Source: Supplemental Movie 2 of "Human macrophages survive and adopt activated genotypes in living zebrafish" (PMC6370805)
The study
The authors put primary human monocytes and macrophages into living zebrafish larvae, into the brain or the bloodstream, and study the cells in this host. Zebrafish are kept at 28.5 °C, so cells cultured beforehand at 28.5 °C or 37 °C are compared.

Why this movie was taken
It is the 37 °C condition of a pair; the companion movie uses cells differentiated at 28.5 °C. Human monocytes were cultured for eight days with human M-CSF at 37 °C, labelled with a cell tracker dye and injected directly into the circulation of anaesthetised larvae 2 days after fertilization. Human cells are shown in blue; green is fli:GFP, marking vessels; a grey transmitted-light image lies behind. Three panels, labelled Head, Trunk and Tail. Each frame is an average intensity projection of 33 planes (2 µm apart), taken every 10 min. Filming began about 3 h after injection; the printed clock runs from 00:00 to 16:00 (h:min), though the caption says 15 h. Scale bar 100 µm.

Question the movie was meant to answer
Where are the injected human cells in the head, trunk and tail, and what do they do over time?

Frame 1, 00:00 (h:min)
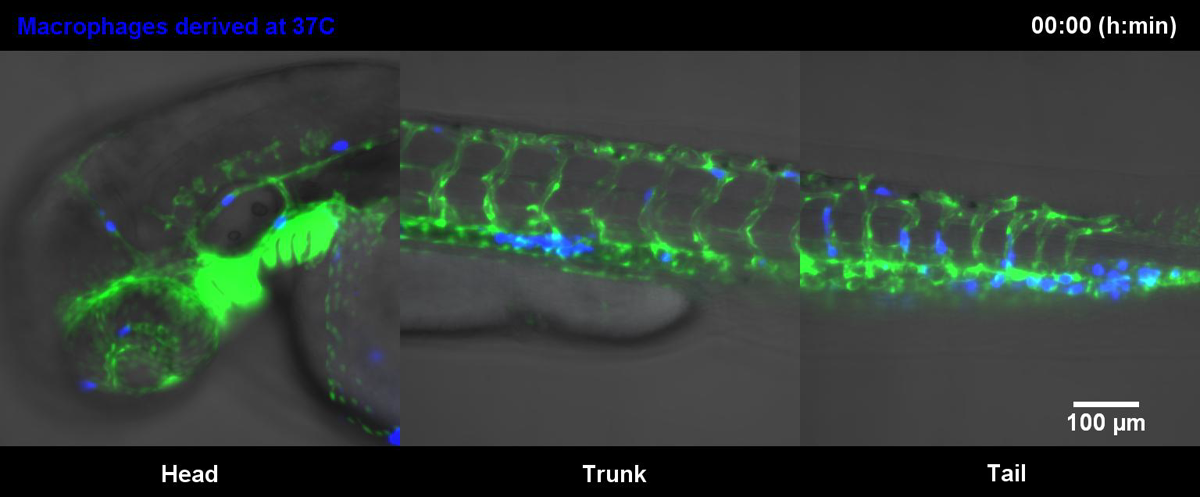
The host is a two-day-old zebrafish larva whose heart already pumps blood out through the dorsal aorta, through narrow intersegmental vessels that become either arteries or veins, and back through the caudal and cardinal veins. fli:GFP marks its endothelium; the solid signal below the ear is mostly pharyngeal arch tissue, because fli1 reporters are also active in neural crest-derived arch cells (PMC9590009). Into this circulation go human monocyte-derived macrophages, cultured with M-CSF at 37 °C and now living at zebrafish temperature. The experiment asks where they settle, and whether they then move, leave vessels or die.

Three hours after injection, blood flow has already spread the cells through the body, unevenly. In the head only a few are scattered, in a midbrain vessel, around the ear and in the eye, besides one dense clump at the ventral edge of the yolk. A dense group occupies the axial vessels of the trunk, and many rounded cells crowd the caudal vein region toward the tail tip. Several cells within tail intersegmental vessels are stretched along the vessel axis, as expected if large human cells are wedged in fine channels, so trapping by size probably explains much of this pattern; adhesion to endothelium could add to it. One frame cannot separate lodged from crawling cells, and the projection cannot prove which are inside the lumen.

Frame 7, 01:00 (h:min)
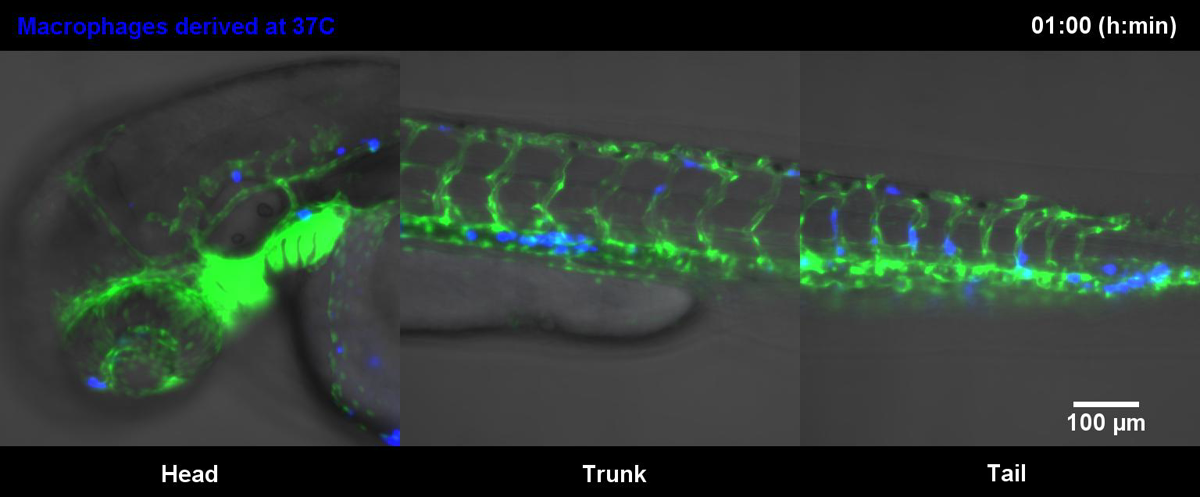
The human cells now separate into held, slowly moving and released populations. Cells stretched in the tail intersegmental vessels keep their places for the hour, as does most of the trunk cluster, which supports firm lodging by size, adhesion or both.

Others probably crawl. One cell in the eye advances steadily around the vessels by the lens, about 35 µm in 40 minutes, and another creeps headward along the dorsal side of the trunk by about 45 µm. Blood in venous intersegmental vessels of zebrafish moves at roughly 250-750 µm per second (PMC6294260) and would carry a free cell that far in a fraction of a second, so these cells must be gripping something, although slow slipping under flow remains possible.

Loss is abrupt: the cell in the midbrain vessel vanishes within 10 minutes, the eye cell after 00:40. A cell leaves the ear's edge as one appears by the hindbrain vessels above it at 00:20, perhaps the same cell. The caudal vein loses more than half of its labelled area, leaving mainly a cluster toward the tail tip. Detachment into flow is likely, but death or leaving the imaged planes cannot be excluded.

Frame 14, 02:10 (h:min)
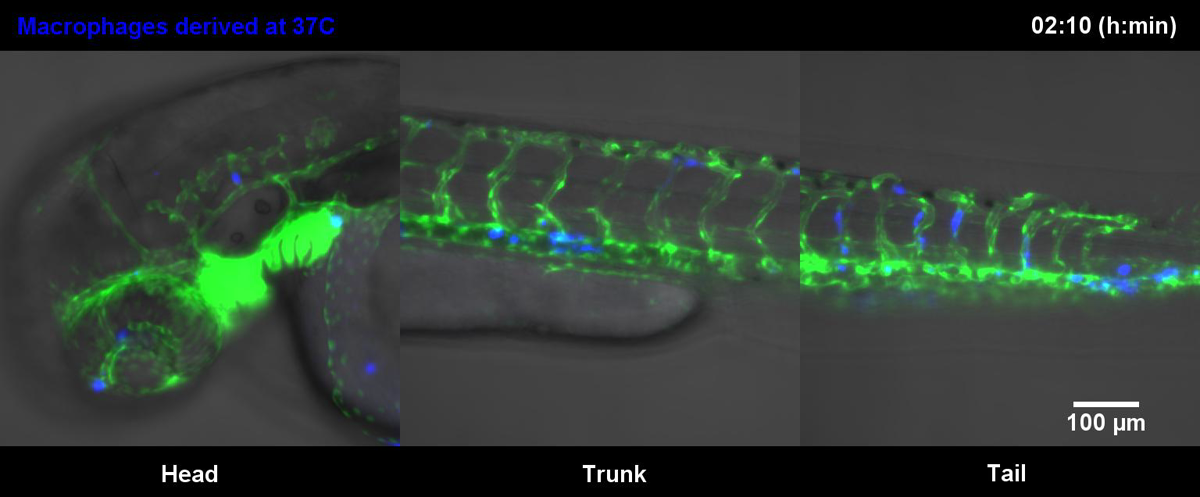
Human cells that looked lodged are now moving within narrow vessels, so size trapping alone does not explain their behaviour. In the tail, one elongated cell climbs dorsally along its intersegmental vessel by roughly 40 µm, almost all of it after 01:20. Its headward neighbour lengthens and by 02:10 has parted into an upper and a lower body, either two cells separating or one dividing. In the trunk, another cell climbs about 30 µm between 01:00 and 01:40 and meets the cell on the dorsal vessel at 01:50, leaving a thin trailing end in the intersegmental vessel. Active crawling fits this pace and the trailing end, but slow pushing by blood pressure would look similar; the flow direction in these vessels is not shown.

Elsewhere, cells move and then settle. The cell above the pharyngeal arches shifts to their rear edge by about 01:20, then stays. A cell lodged beside the lens by 01:40 also holds, so arrivals still occur. The hindbrain cell above the ear stays put.

Losses continue: the rear hindbrain cells are gone by 01:50, as is one that had moved ventrally along the yolk margin. The clump at the ventral yolk edge shrinks sharply between 01:00 and 01:20, though it lies at the edge of view. The trunk cluster thins, leaving rounded cells at its headward end, probably through detachment, although death remains possible. The tail-tip cluster persists.

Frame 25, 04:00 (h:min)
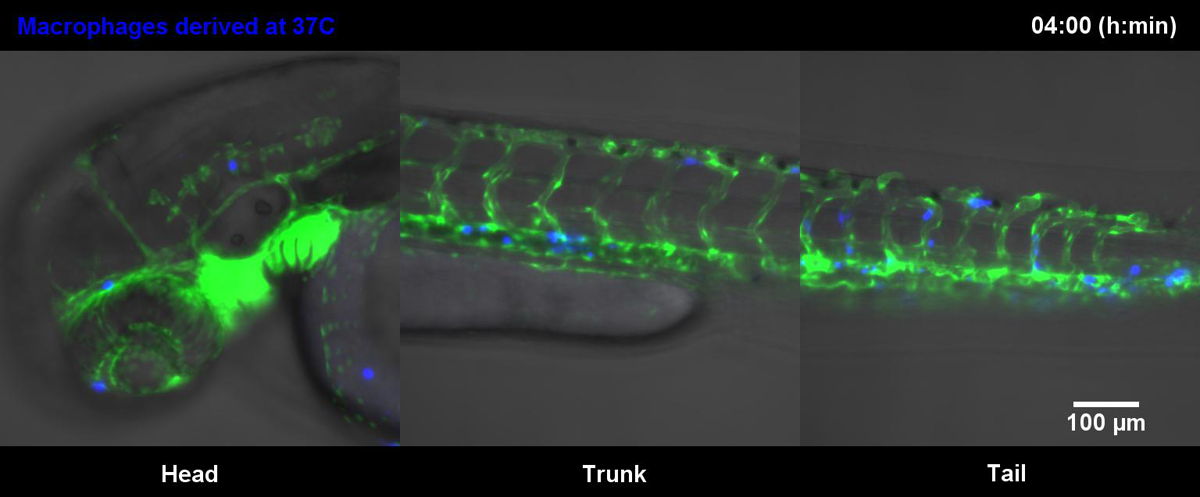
The human cells grip and release the vessel wall, so lodging here is lasting for some and temporary for others. In the tail, the climbing cell reaches the dorsal anastomotic vessel by 02:30, still trailing a tapered end in the intersegmental vessel. By 02:50 it has turned to lie along the dorsal vessel, where it stays. Crawling followed by firm adhesion fits well. Flow could have pushed it round the corner, and slow local flow could let it rest there. The headward neighbour stays parted, its upper body about 40 µm above a small rounded one, while a stretched cell farther tailward keeps its shape.

The tail-tip cluster loses about half its labelled area and breaks up into fewer, separated, rounded cells, so crowding there is not permanent trapping. Release into blood is probable; death is not excluded.

Head cells also leave: the one by the lens is gone by 02:30, as others come and go along the dorsal eye vessels. The cell behind the arches holds until 03:20, then shifts ventrally over the yolk by about 40 µm in each of the next two intervals and is gone by 03:50, probably losing its grip in stages. The axial trunk group shrinks by about a third while its foremost cells edge headward by some 30 µm. The dorsal trunk cell holds, and the thin trailing end below it is gone by 04:00.

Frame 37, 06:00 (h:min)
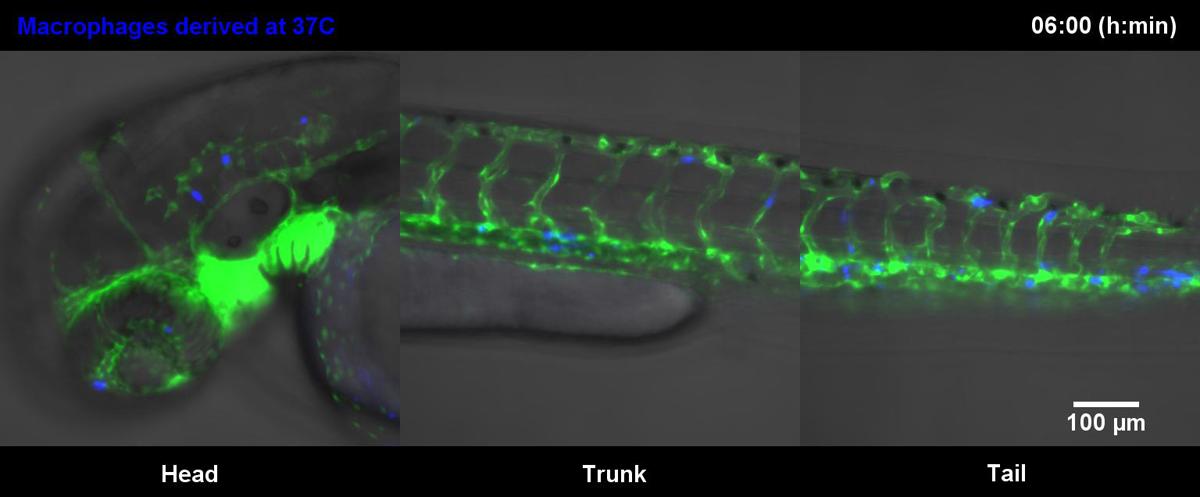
Human cells now travel both up and down intersegmental vessels, so their movement is not one-way. In the rear trunk, a cell held on the dorsal vessel until 05:20 enters an intersegmental vessel by 05:40 and descends about 30 µm in the next 20 minutes. In the tail, the upper body beside the earlier climber lengthens at the top of its vessel at 04:20, stretches about 40 µm headward along the dorsal vessel at 04:30 and is gone by 04:40. Farther tailward, the stretched signal resolves into a lower cell and one that has reached the top of the vessel, either two cells drawing apart or one dividing. Crawling fits, but so does slow pushing, since arterial and venous intersegmental vessels carry opposite flow.

The foremost axial trunk cell creeps about 55 µm headward from 04:00 and is gone by 05:20, while the core of that group holds but thins.

In the head, a cell moves about 100 µm rearward along the dorsal eye vessels between 04:00 and 04:50, then vanishes by 05:00. Another appears stretched in a midbrain vessel at 05:20. One lies before the ear by 05:40 and has shifted some 25 µm toward it by 05:50; identity is uncertain. The yolk cell leaves after 05:00. The hindbrain and ventral-eye cells hold, while the tail-tip cells regroup.

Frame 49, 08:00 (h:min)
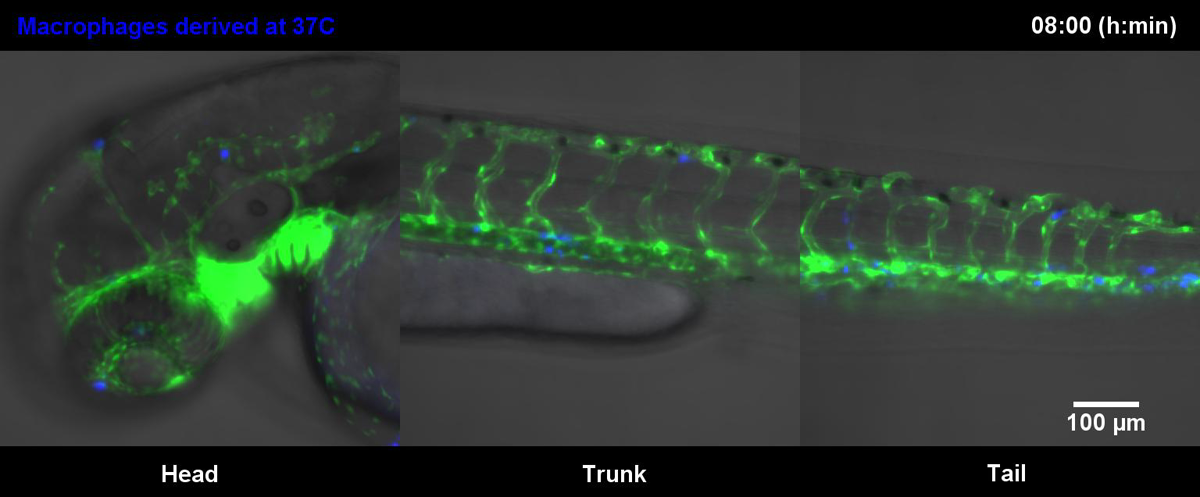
Human cells complete the trip from intersegmental vessel to axial vessels, and long-held cells still let go. In the rear trunk, the descending cell moves another 29 µm or so by 06:10 and is gone from its vessel by 06:20, when one appears at its base, roughly 75 µm lower. If it is the same cell, it sped up more than twofold, so flow probably helped. It dims from 07:00 and is gone by 07:30.

In the tail, the cell on the dorsal vessel, apparently the earlier climber, holds through 07:40 but is missing by 07:50, so its adhesion was reversible even after about five hours. The neighbouring upper intersegmental cell and the main trunk group remain.

In the head, the cell before the ear narrows at 06:20 and is gone by 06:30. A large elongated cell then lies at the rear hindbrain at 06:40 only, while another settles on the dorsal midbrain vessel and stays. The eye cell stretches near the lens, then fades from 07:20; moving deeper, losing dye or dying could each explain that.

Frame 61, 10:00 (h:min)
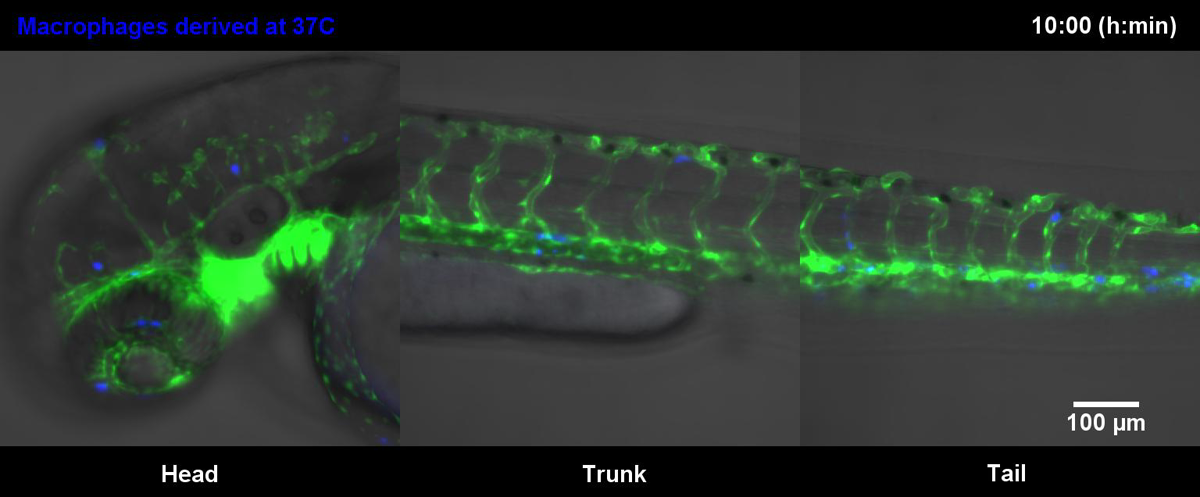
Human cells are still entering, gripping and leaving head vessels some 11-13 hours after injection, so the circulation probably still supplies cells. The eye signal near the lens brightens and elongates at 08:10-08:20, dims, then recovers, and two cells lie side by side from 09:30. This weakens dye loss or death as the explanation for its fading and favours movement in depth or replacement by another cell.

The rear hindbrain catches a large, bright mass at 08:10 that is gone 10 minutes later. Nearby, a stretched cell arrives by 08:30, creeps toward the ear and is gone by 09:30. The long-held hindbrain cell shifts about 20 µm toward the ear, after holding until 09:20; crawling is likely, though a flow change could shift it. One cell arrives in front of the eye by 09:00 and stays. A second cell touches the ventral-eye cell at 09:30 and slips along the eye's ventral edge, and a small signal appears on the dorsal eye vessels at 09:50.

The tail's upper intersegmental cell and the dorsal trunk cell remain, the latter stretched along its vessel. The axial trunk group thins further, losing its headward cell by 09:20, probably by release, while the tail-tip cells persist in a changing arrangement.

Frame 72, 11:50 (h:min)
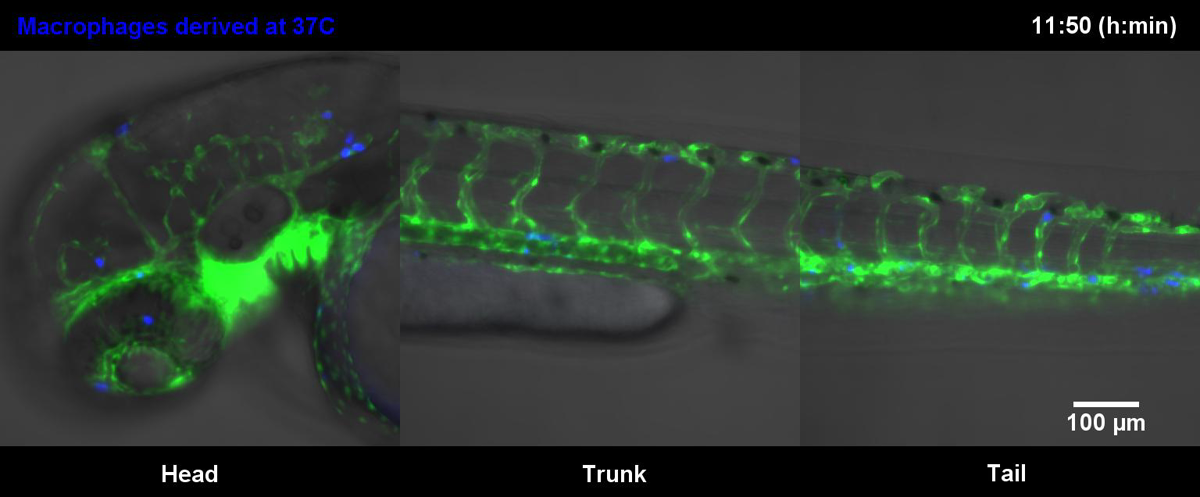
Human cells are now gathering at one site in a head vessel. A rounded cell appears at the rear hindbrain by 11:00 and stays. The signal there more than doubles by 11:20, and about three touching cells lie along the vessel by 11:50, with another some 60 µm away dorsally. Successive arrivals held at a narrow or adhesive spot probably explain this, perhaps helped by sticking between cells; division cannot be ruled out.

The long-held hindbrain cell continues toward the ear, covering about 40 µm in an hour. It flattens along the ear's dorsal edge at 11:00 and is missing by 11:10. This steady approach followed by abrupt loss fits crawling, then release. The dorsal midbrain cell, steady until about 10:40, shifts some 40 µm, mostly after 11:30.

The paired eye cells become one rounded signal by 10:40, through departure or overlap, and the small signal on the dorsal eye vessels holds. The tail's upper intersegmental cell, dorsal trunk cell and axial trunk group hold; the tail-tip cells persist but rearrange.

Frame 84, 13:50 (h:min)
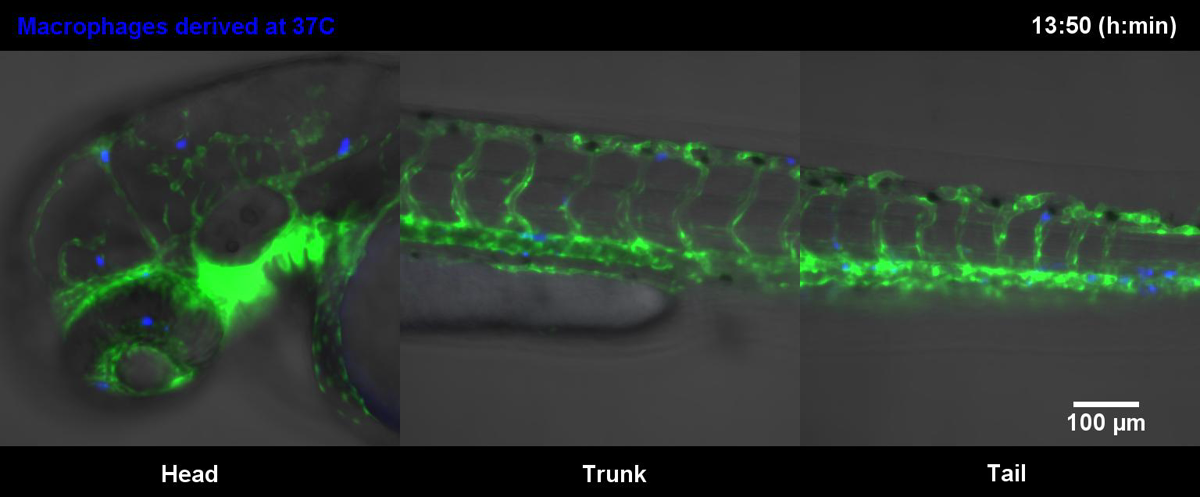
Human cells at the hindbrain site detach faster than they are replaced, so the gathering there is temporary. The cell lying dorsal to it leaves by 12:10, and by 12:40 only one small cell remains. The site is empty at 13:20, a cell lies about 70 µm toward the ear at 13:30, and signal is back at the original spot by 13:40 and elongated at 13:50. Renewed capture at a narrow or sticky place is probable, but so is one cell moving back and forth.

The dorsal midbrain cell shifts farther dorsally, fading, and is gone by 12:40. At 12:50 two thin segments span about 95 µm of the vessel running from the dorsal midbrain toward the eye; they are gone by 13:00. This suits cells squeezed in a fine channel, or one caught moving while the planes were scanned. A rounded cell then appears over the hindbrain and drifts rearward by about 40 µm; another sits atop the midbrain vessel at 13:50. The small dorsal eye signal enlarges at 12:30-12:50, as if a second cell paused there.

The forebrain and eye cells hold. A trunk cell appears low in an intersegmental vessel at 12:40 and climbs about 40 µm by 13:50, so upward movement still occurs. The axial trunk, upper tail intersegmental and tail-tip cells persist, showing that retention still varies by site.

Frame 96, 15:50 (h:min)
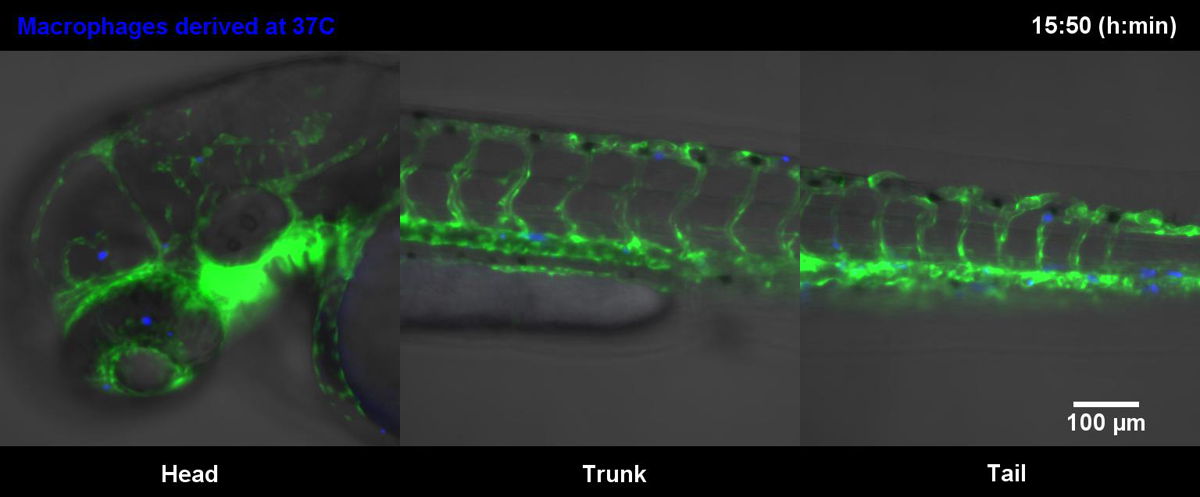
The human cells give up their hindbrain site but hold on elsewhere, so about 19 hours after injection persistence still depends on location. The hindbrain signal stays large until 14:40, drops sharply at 14:50, partly recovers at 15:00 and is gone by 15:10. Detachment, with one more cell passing or the last one reshaping, probably explains this; death is possible but fits the recovery less well. The cell atop the midbrain vessel is gone by 14:00. The rounded cell over the hindbrain fades by 15:00, while a separate small signal beside it, seen from 14:20, stays put, perhaps a fragment or a cell lying deeper.

Movement continues and can reverse. The small signal long held on the dorsal eye vessels travels about 80 µm forward between 14:40 and 15:10, pauses, then signal lies about 60 µm back along the same path at 15:40 and is gone from it by 15:50. If this is one object it is not simply following flow; a cell, or dye inside a host phagocyte, could do this. A cell beside the lens appears only at 14:50. The trunk intersegmental cell climbs a further 45 µm by 14:10, then is gone.

The forebrain, main eye, dorsal trunk and upper tail intersegmental cells hold, as do reduced axial trunk signal and the shifting tail-tip group. Stable adhesion or wedging fits; position alone does not show that they have left the vessels.

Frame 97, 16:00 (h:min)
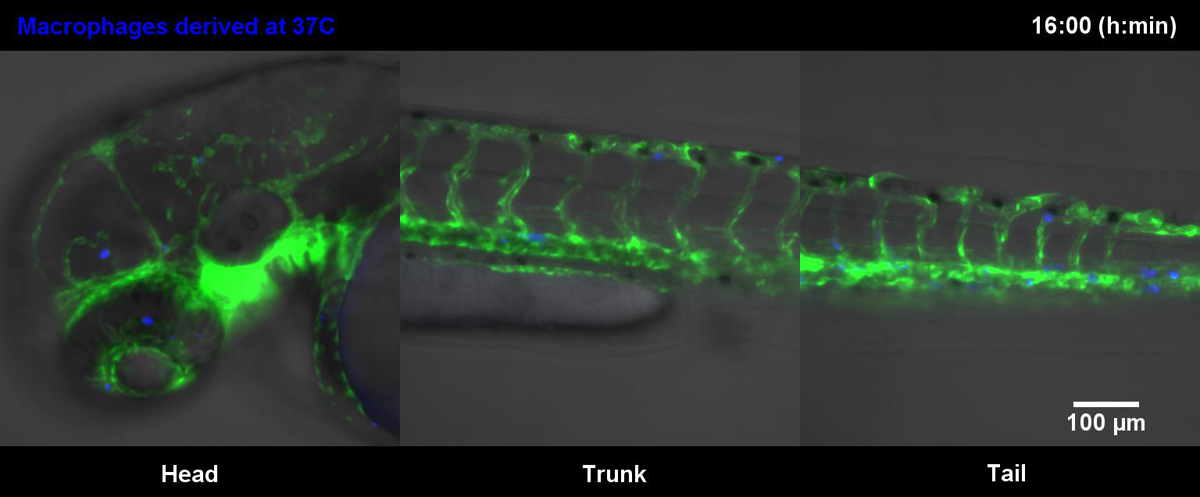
The remaining human cells mostly keep their hold during these last 10 minutes. The forebrain, main eye, midbrain-vessel base and upper tail intersegmental cells hold, as does the small hindbrain signal. Head cells and vessels differ in position by no more than a few micrometres, so small displacements there are not evidence of crawling.

Some turnover continues. The small signal beside the main eye cell stays, while a fainter one appears about 40 µm behind it and another at the front of the yolk. These could be cells passing through or settling, or fragments of dying cells. A cell along the rear dorsal trunk lies roughly 10 µm further headward while its vessels barely move, consistent with slow crawling. The tail-tip group again shifts without dispersing.

About 19 hours after injection, cells therefore persist in all three regions, most clearly near the caudal vein, although fewer than at the start. Reversible adhesion combined with wedging in fine vessels probably explains this. The movie does not establish exit into tissue or the fate of the lost cells.

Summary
The larva's circulation delivers human macrophages to every region, and the vessel wall retains some while others let go. At 00:00, about 3 h after injection, cells are sparse in the head apart from a clump at the ventral yolk edge, grouped in the trunk axial vessels, stretched in tail intersegmental vessels and crowded around the caudal vein. Size trapping probably explains part of this pattern, but not all. Cells climb intersegmental vessels early (trunk 01:00-01:50; tail 01:20-02:50) and late (trunk 12:40-14:10), while a rear-trunk cell descends another at 05:40-06:10. The tail climber settles on the dorsal vessel, then is gone by 07:50. Such slow movement favours crawling with reversible adhesion, although slow pushing by flow remains possible.

The caudal crowd thins, mostly by 04:00, and the trunk group shrinks over the whole movie; by 16:00 labelled area in trunk and tail is down to about one seventh or one eighth of the start. In the head, cells arrive and leave until the end: signal collects at the rear hindbrain from 11:00 and is gone by 15:10. Release, death, dye loss and movement out of the imaged planes could each contribute to the losses.

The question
The movie answers the question partly. It shows well where the cells are: few, scattered and changing in the head, mainly along axial and dorsal vessels in the trunk, and in intersegmental vessels and the caudal vein region in the tail (compare 00:00, 08:00 and 16:00). It also shows what they do: hold, creep, disappear abruptly and reappear elsewhere, with declining visible signal (00:00-08:00 in the tail, 11:00-15:10 at the hindbrain). It does not show whether cells leave vessels, because depth is projected, nor whether lost cells die. Ten-minute intervals leave many identities uncertain, and some small late signals could be fragments or dye inside host phagocytes. The companion larva with 28.5 °C cells loses a similar share of its trunk signal, so that loss is not special to 37 °C culture, but one larva per condition, with different starting loads, cannot reveal a temperature effect.

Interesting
1. Macrophages move both up and down intersegmental vessels. They could be crawling, or following arterial and venous flow. I am confident of both directions, but not of the cause. Fast imaging of labelled red cells would give flow direction; stopping the heart briefly or blocking human integrins would separate crawling from pushing.

2. The rear hindbrain vessel repeatedly gains and loses human cell signal: at 00:00-01:10, briefly at 06:40 and 08:10, and for much of 11:00-15:00. A narrow or adhesive segment might capture passing cells. Confidence is moderate, since one cell returning could mimic part of this. Individually coloured cells, vessel diameter measurements and several larvae would test it.

3. Signal at the ventral front of the eye is present throughout, fading after about 10:30, and a forebrain cell arriving by 09:00 remains at 16:00. The dorsal trunk site also keeps its signal: as the trunk's vessels shift about 45 µm headward, the cell stays in place relative to them. These sites may allow stable adhesion, wedging or exit into tissue. Persistence of signal is fairly certain; continuous identity and exit are not. Single-plane imaging with a lumen dye and a viability reporter would decide.

